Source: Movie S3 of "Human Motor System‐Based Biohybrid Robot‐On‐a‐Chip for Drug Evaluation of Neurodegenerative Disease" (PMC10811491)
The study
The authors join a human stem-cell-derived brain organoid, motor neuron spheroids and a skeletal muscle bundle on a 3D-printed support, and test whether movement of the muscle bundle can serve as a readout for drugs acting on the brain part.

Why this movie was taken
Here the brain part is a midbrain organoid made from iPSCs of a Parkinson's disease patient (LRRK2-G2019S mutation). The muscle bundle of the assembled chip was filmed by microscope before (control) and after 100 µM levodopa (L-dopa), a dopamine replacement agent, was added to the reservoir on the organoid side for 10 h. The image is greyscale transmitted light, with no fluorescent marker. The opening frame is labelled "Before L-dopa treatment"; the treated footage appears to follow in the same file, but the last frame carries no label. The dark mass is presumably the muscle bundle, with its edge against the brighter medium. Frame interval, playback speed and scale are not given.

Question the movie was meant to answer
Does the movement of the muscle bundle differ before and after levodopa treatment, and if so how?

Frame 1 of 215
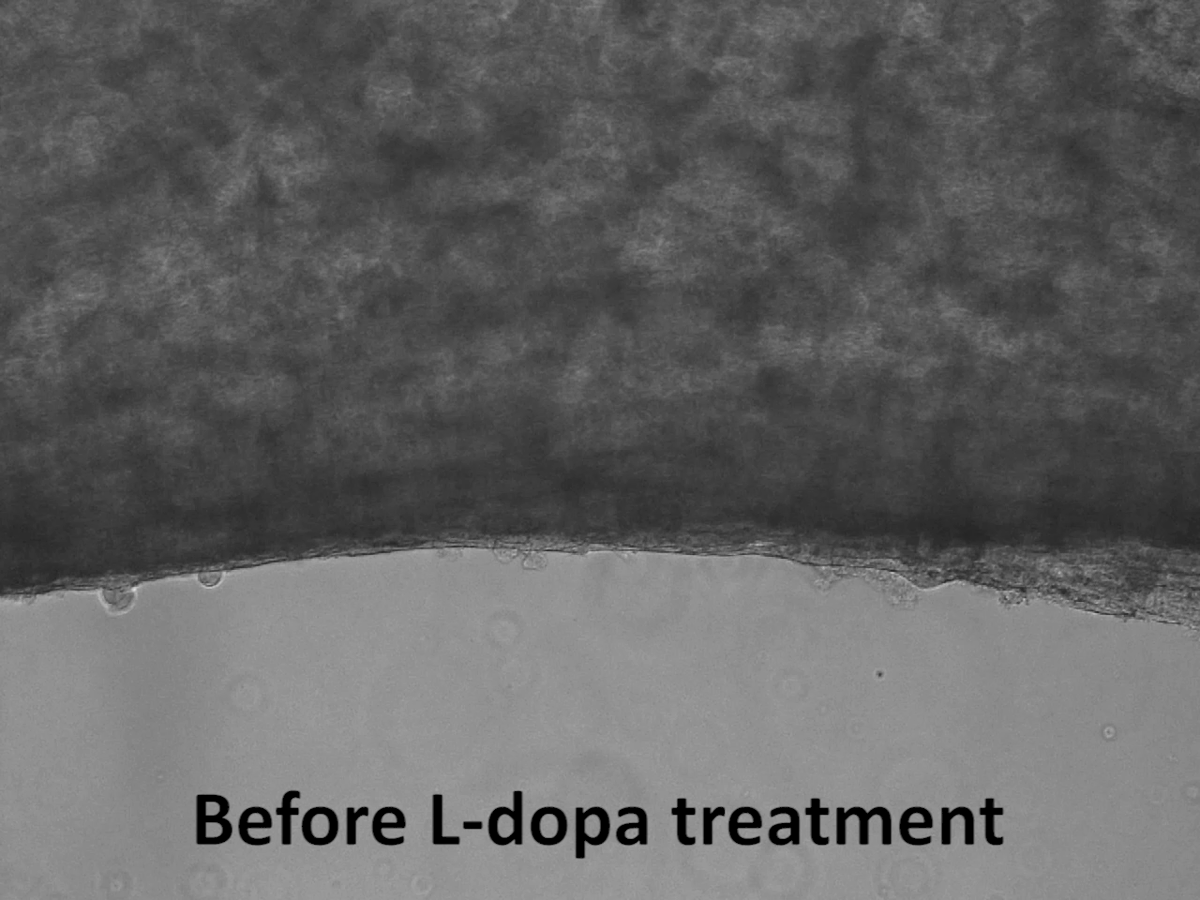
The muscle bundle is the output end of a small human motor pathway: midbrain organoid, motor neuron spheroids, then skeletal muscle, and only the muscle appears to be in view. In such a chain, motor neurons release acetylcholine onto myotubes, which depolarise, release calcium from the sarcoplasmic reticulum and shorten by actin–myosin sliding. The organoid should tune how often the motor neurons fire. In the body, midbrain dopamine neurons reach motor neurons mostly indirectly, through basal ganglia and cortex, so this chip is a shortcut. The LRRK2-G2019S mutation increases kinase activity and, in other work, impairs dopamine neurons. Levodopa should help if surviving cells take it up and decarboxylate it to dopamine, and if that changes drive to the muscle.

Here, before the drug, the bundle is a thick, compact tissue that blocks much of the light. Fine strands run along its margin, consistent with myotubes and matrix aligned by tension, while a few rounded cells, perhaps loosely attached or dying, cling to the surface. One still cannot show whether the muscle is quiet or mid-twitch, nor whether it is innervated. Displacement of the margin and internal texture will be the evidence, though cultured myotubes can also twitch without nerve input.

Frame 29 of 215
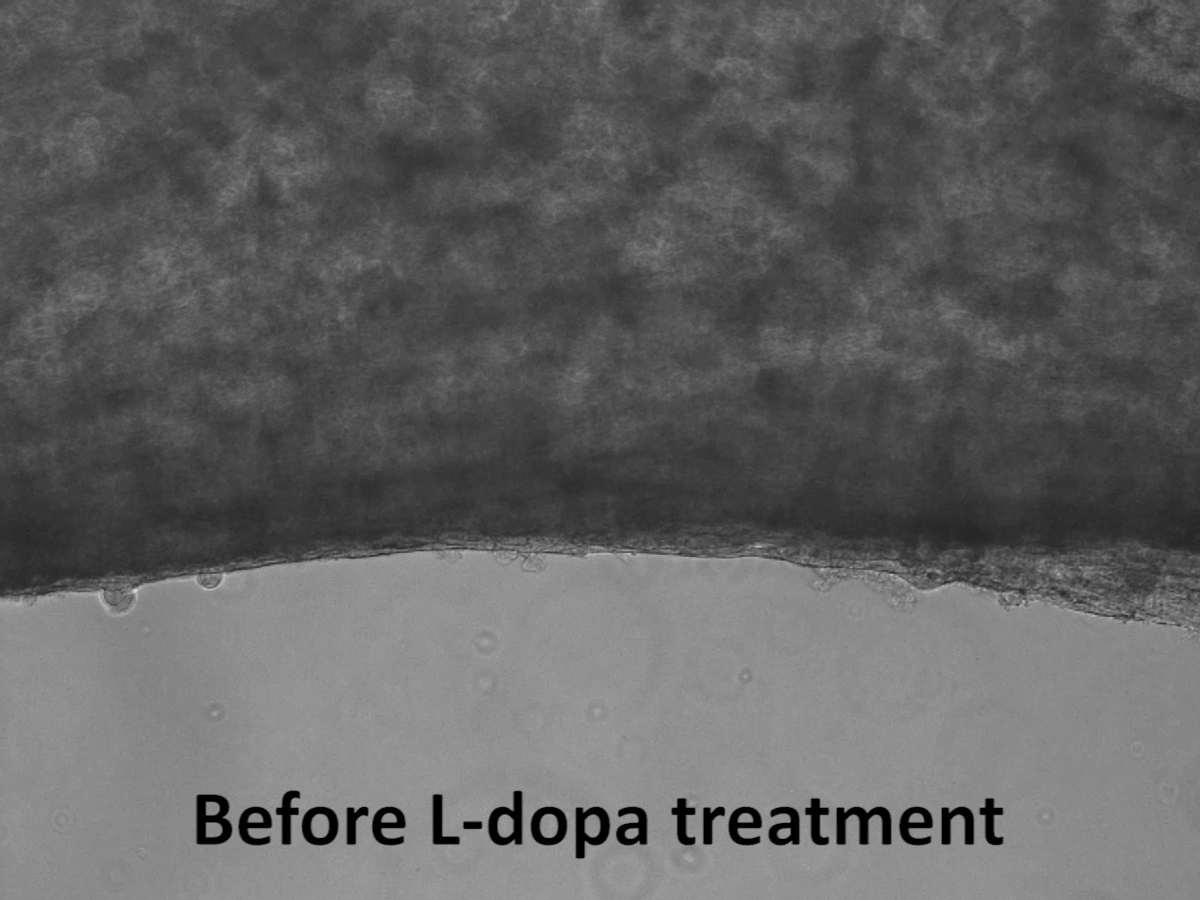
The muscle bundle stays essentially at rest through this stretch of the untreated baseline. Its margin, the rounded cells attached to it and the internal texture hold their positions, with at most a barely perceptible shift of the margin that I would not call a twitch. Particles drifting in the medium show that time is passing, so the stillness belongs to the tissue. A coordinated contraction should pull the margin and the deeper texture together and then release them, and no such cycle is evident, though a very brief twitch could fall between the sampled frames.

Weak drive from the patient-derived organoid is one possible reason, probably the one the authors have in mind. Silent motor neurons, immature neuromuscular junctions or poorly excitable myotubes would look the same, as would scattered fibres shortening too weakly to move the anchored bundle. Without a healthy-organoid comparison here, this quiet sets a baseline but does not identify a Parkinson's defect.

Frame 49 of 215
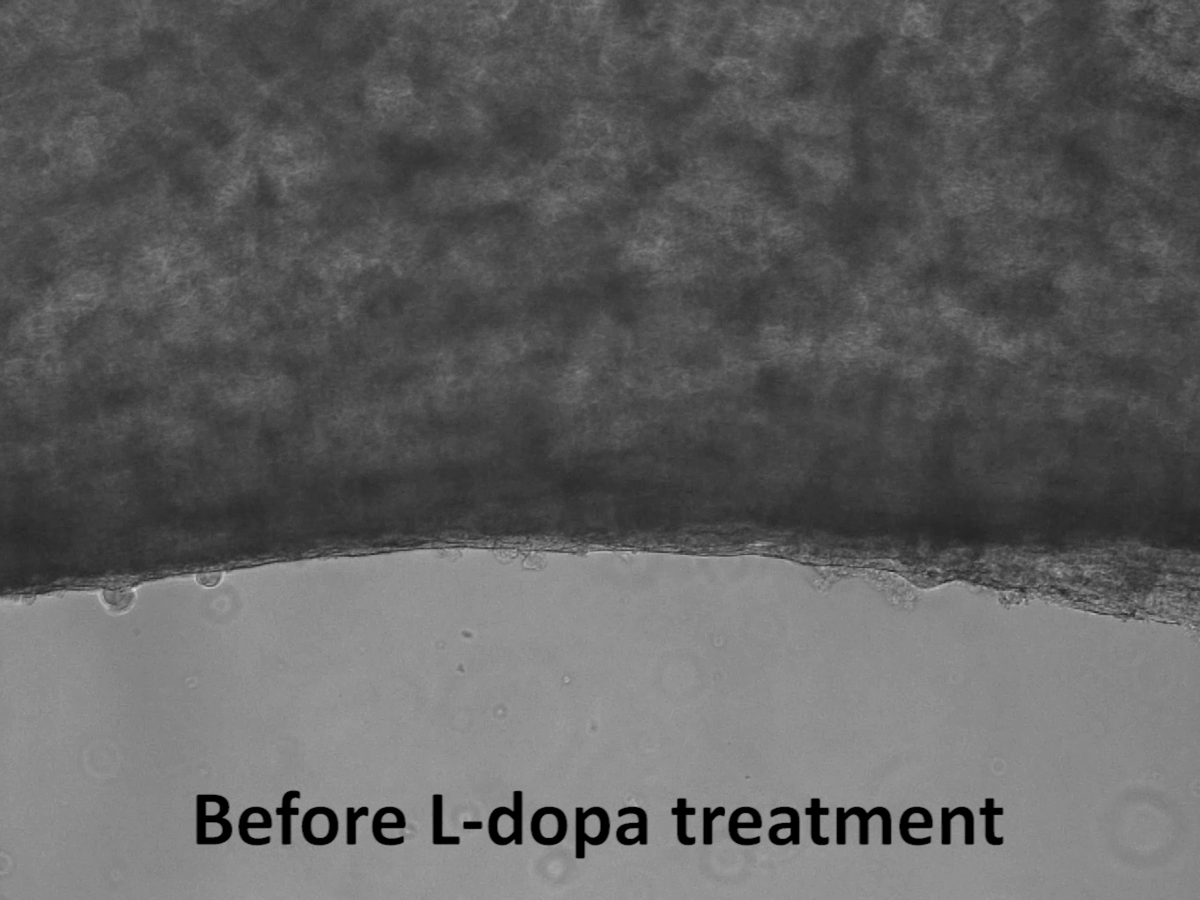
The muscle bundle remains quiet without the drug. Its margin, attached cells and deeper texture keep their arrangement, with only a tiny offset of the margin that shows no pull-and-release cycle and is too small to separate from drift. Nearby particles drift and sharpen as they move through the focal plane while the margin stays in focus, so I see no sign of the tissue moving in depth either.

This extended quiet makes a rhythm of large, frequent contractions unlikely during the baseline, though rare or very brief twitches could still be missed. Most myotubes are probably relaxed, with cytosolic calcium too low to free actin's myosin-binding sites, while matrix and anchorage hold the bundle in shape under passive tension. Unsynchronised firing of a few fibres could also be absorbed by that stiff tissue. The frames still cannot tell whether the organoid, the motor neurons, the junctions or the muscle itself limits movement.

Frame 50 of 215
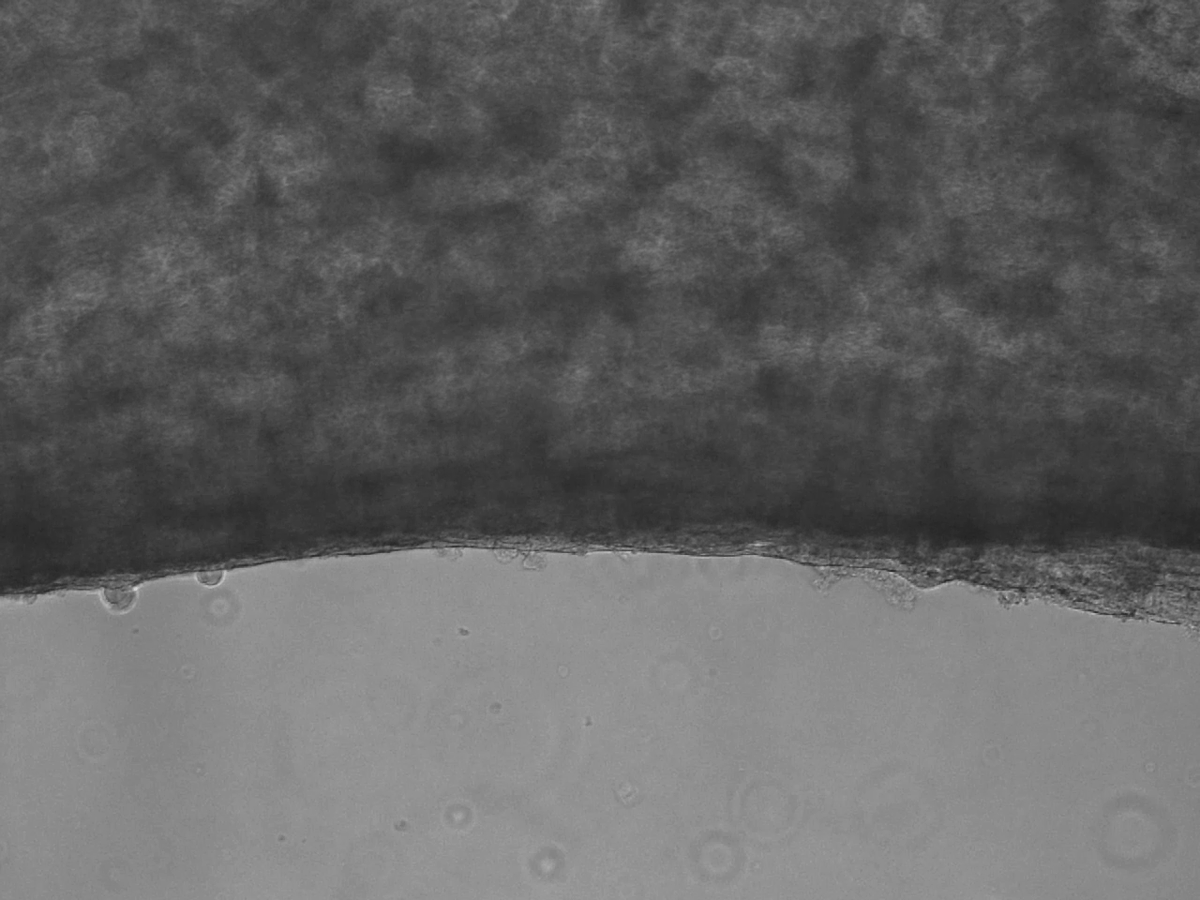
The muscle bundle is still at rest, and almost certainly still untreated. The caption has gone, but the same drifting particles lie only slightly displaced from where they were one frame earlier, and the same rounded cells cling to an unchanged margin. Ten hours in levodopa would have scattered those loose particles, so this is continuous baseline rather than the start of the treated recording. The caption's loss should not be read as drug addition.

Neither the margin nor the deeper texture shifts beyond frame-to-frame jitter, so the myotubes show no shared shortening here. They are probably relaxed, with the bundle's outline held by passive tension, as before. One interval adds little to the case for weak neural drive. A real drug comparison has to wait for footage in which the loose particles, attached cells or bundle position change abruptly, as expected after a 10 h gap.

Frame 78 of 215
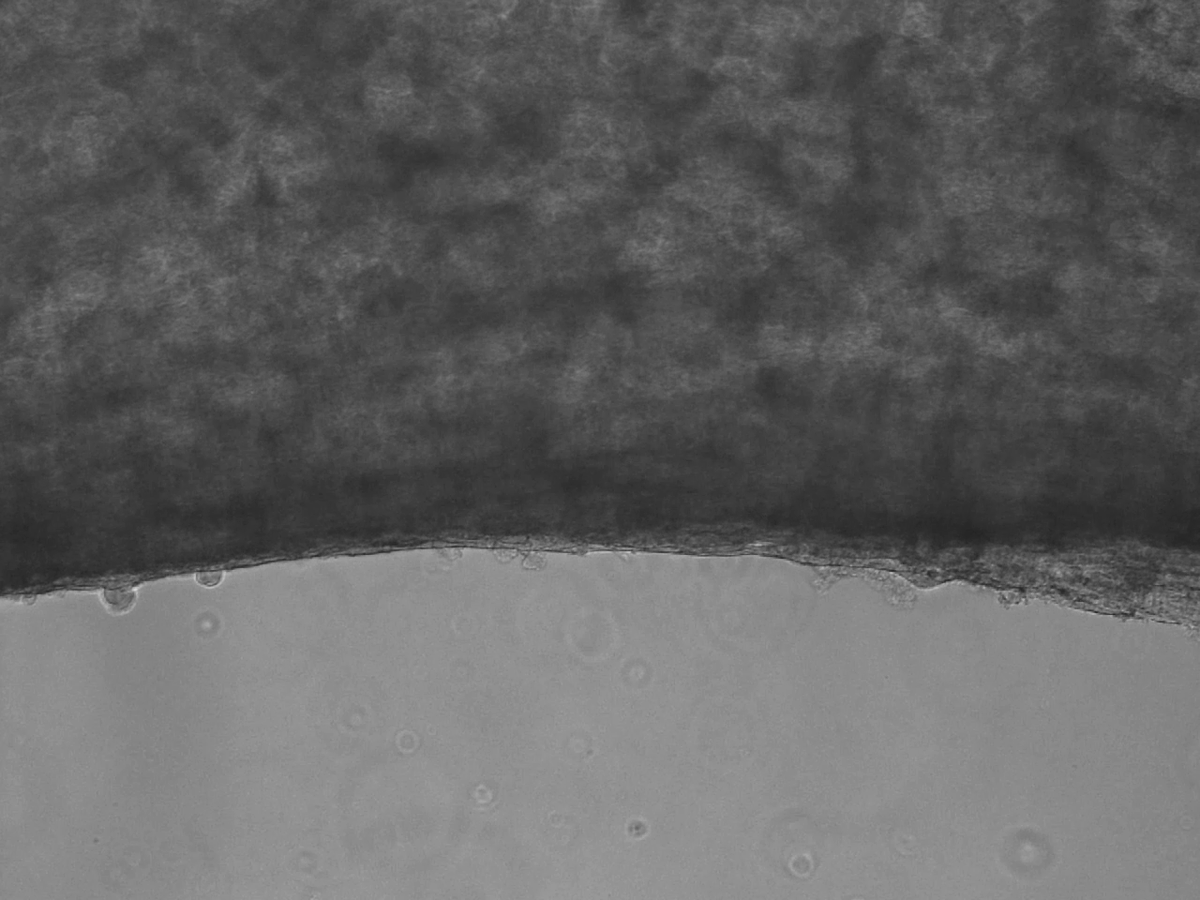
The muscle bundle is still at rest in what is most likely the same untreated recording. Its margin, attached cells and deeper texture stay in place throughout, and the loose particles move on gradually with no sudden rearrangement, so nothing marks a 10 h gap.

The medium gives a second, independent check: a bundle shortening as a unit should tug the fluid beside it back and forth, yet a particle just off the margin creeps steadily one way. The drift is therefore probably slow flow or settling in the reservoir, not stirring by muscle. Twitches lasting less than a few frames could still be missed.

The longer quiet strengthens the case that few myotubes are being activated together. They may receive little acetylcholine from the motor neurons, or may respond too weakly to move the anchored tissue. Stillness alone cannot place the fault in the LRRK2-mutant organoid.

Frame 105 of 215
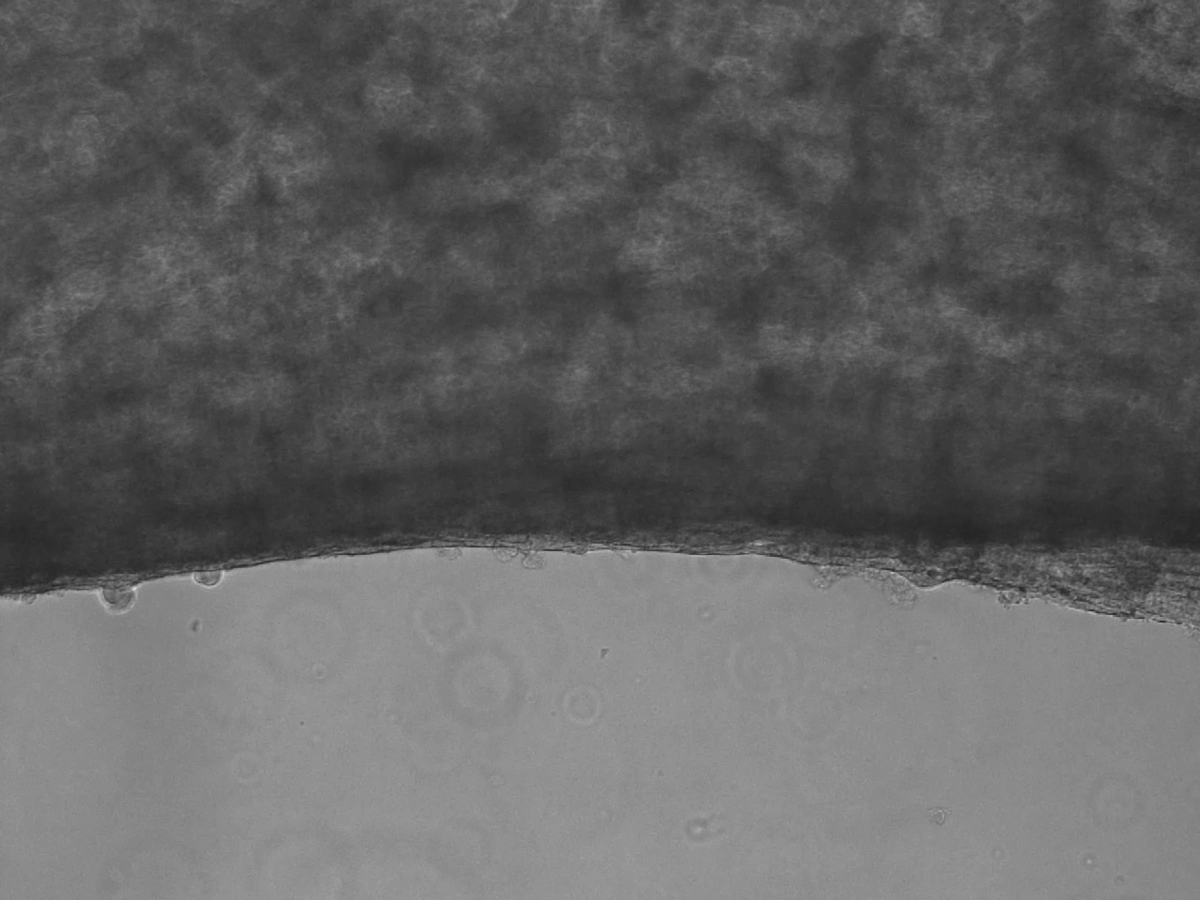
The muscle bundle stays at rest, with neither a twitch nor a slow tightening. Its margin, the clumps and rounded cells attached to it, and the deeper texture end where they began, so passive tension in the matrix and resting myotubes still appears balanced against the anchors. Tiny outward nudges come and go within a few frames, but the tissue does not shorten during them and a loose particle tends to wobble in step, so they are probably vibration rather than weak contractions. A sustained rise in myotube calcium could have shortened the bundle gradually, yet no lasting shift builds up.

The loose particles keep drifting along the bundle, some edging toward it and some away, without a sudden rearrangement, so this is most likely still the untreated recording.

Nearly half the file has now passed without visible coordinated contraction. Weak neural drive fits that quiet, but so do poor junctions or weak myotubes. Anchorage adds another possibility: if fibres shorten evenly between two fixed ends, tissue near the middle may move little, so activity could be underestimated if this view lies there.

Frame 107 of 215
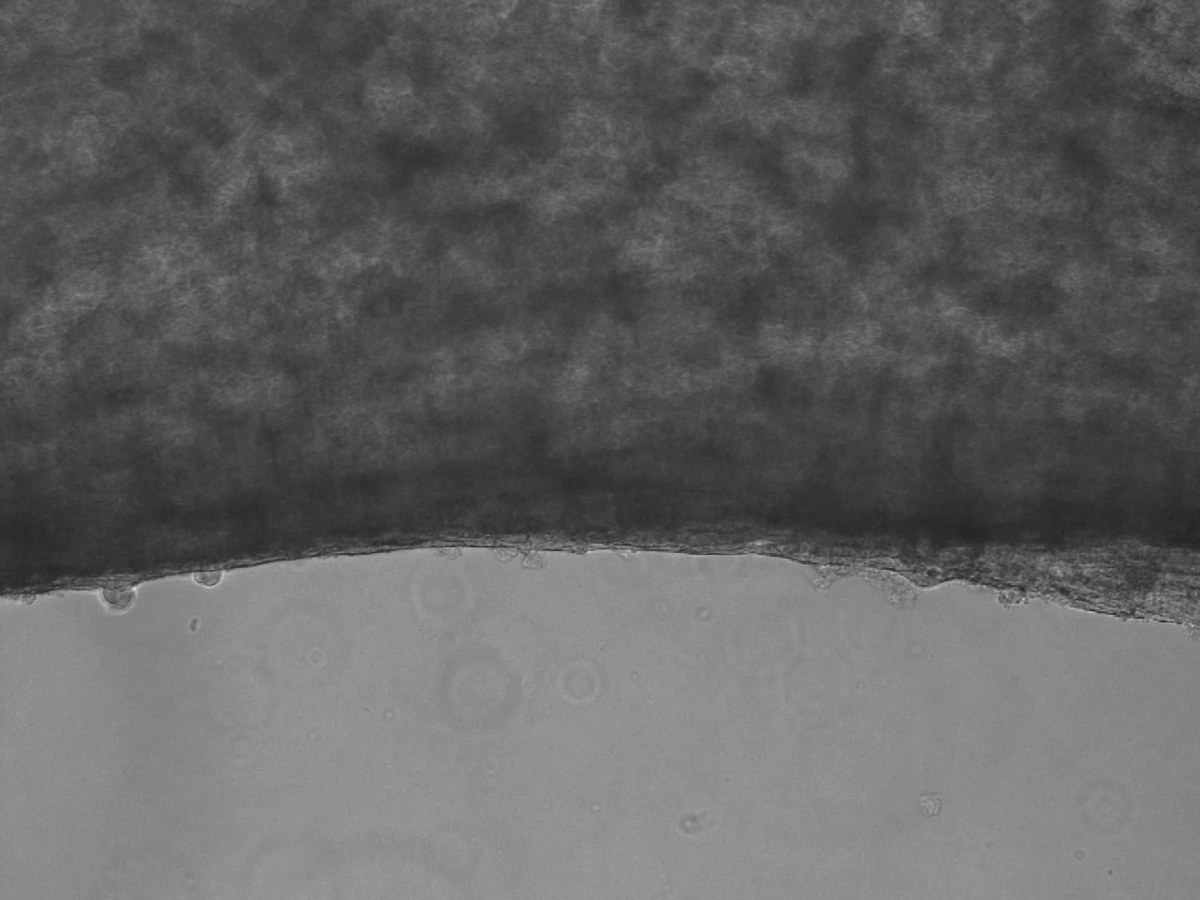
The muscle bundle is still at rest: its fibrous margin and the cells stuck to it keep their places to within jitter, and the deeper texture does not shift with any shared pull. The myotubes therefore show no coordinated shortening over these two frames, and passive tension still appears to hold the tissue's shape.

The medium does move. Several particles shift noticeably toward the bundle while others barely move or edge away from it, so flow probably differs with depth, as in slow convection or settling. Because the margin does not move with those particles, their motion gives no evidence of contraction.

Most of the particle pattern remains recognisable, so this is probably still the untreated recording, with no sign of the 10 h gap. So short an interval adds little about neural drive, and nothing yet about a levodopa response.

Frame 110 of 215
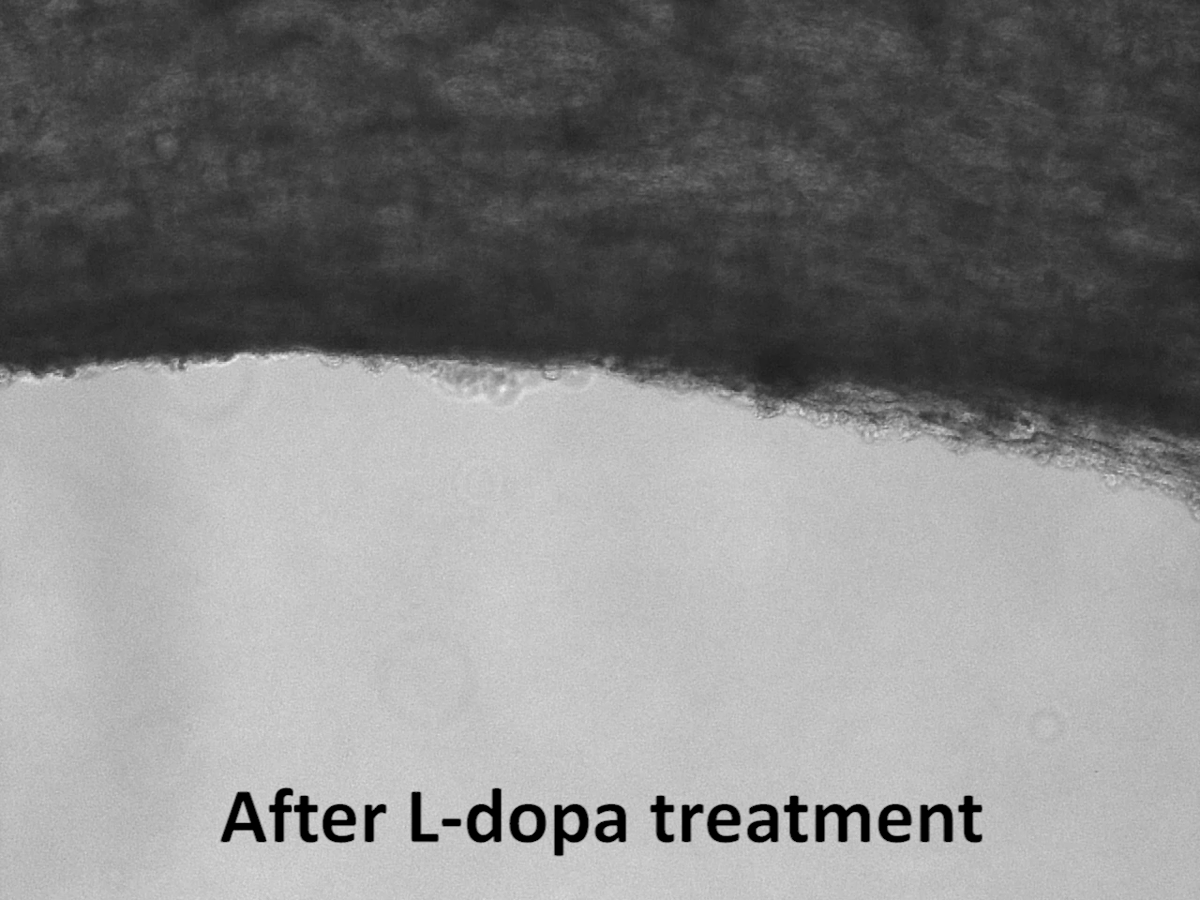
The muscle bundle has now been treated with levodopa, as the new caption states, for 10 h on the organoid side according to the study. This supports reading everything before this frame as untreated baseline. The jump in the margin is not a contraction: the attached cells, loose particles and lighting all change with it, so this is a separate recording, perhaps of another stretch of the bundle. For the same reason, the rougher margin and its cluster of rounded cells cannot be called drug effects, and the bundle's new position does not show shortening.

Ten hours should be ample for surviving dopamine neurons to take up levodopa, decarboxylate it and release dopamine, which could act through D1- or D2-type receptors to change firing that reaches the motor neurons. Other cells can also convert levodopa, and some may reach motor neurons or muscle directly. Fibrous strands still run along the bundle, so aligned contractile tissue probably persists. Whether it now twitches must be judged against this frame.

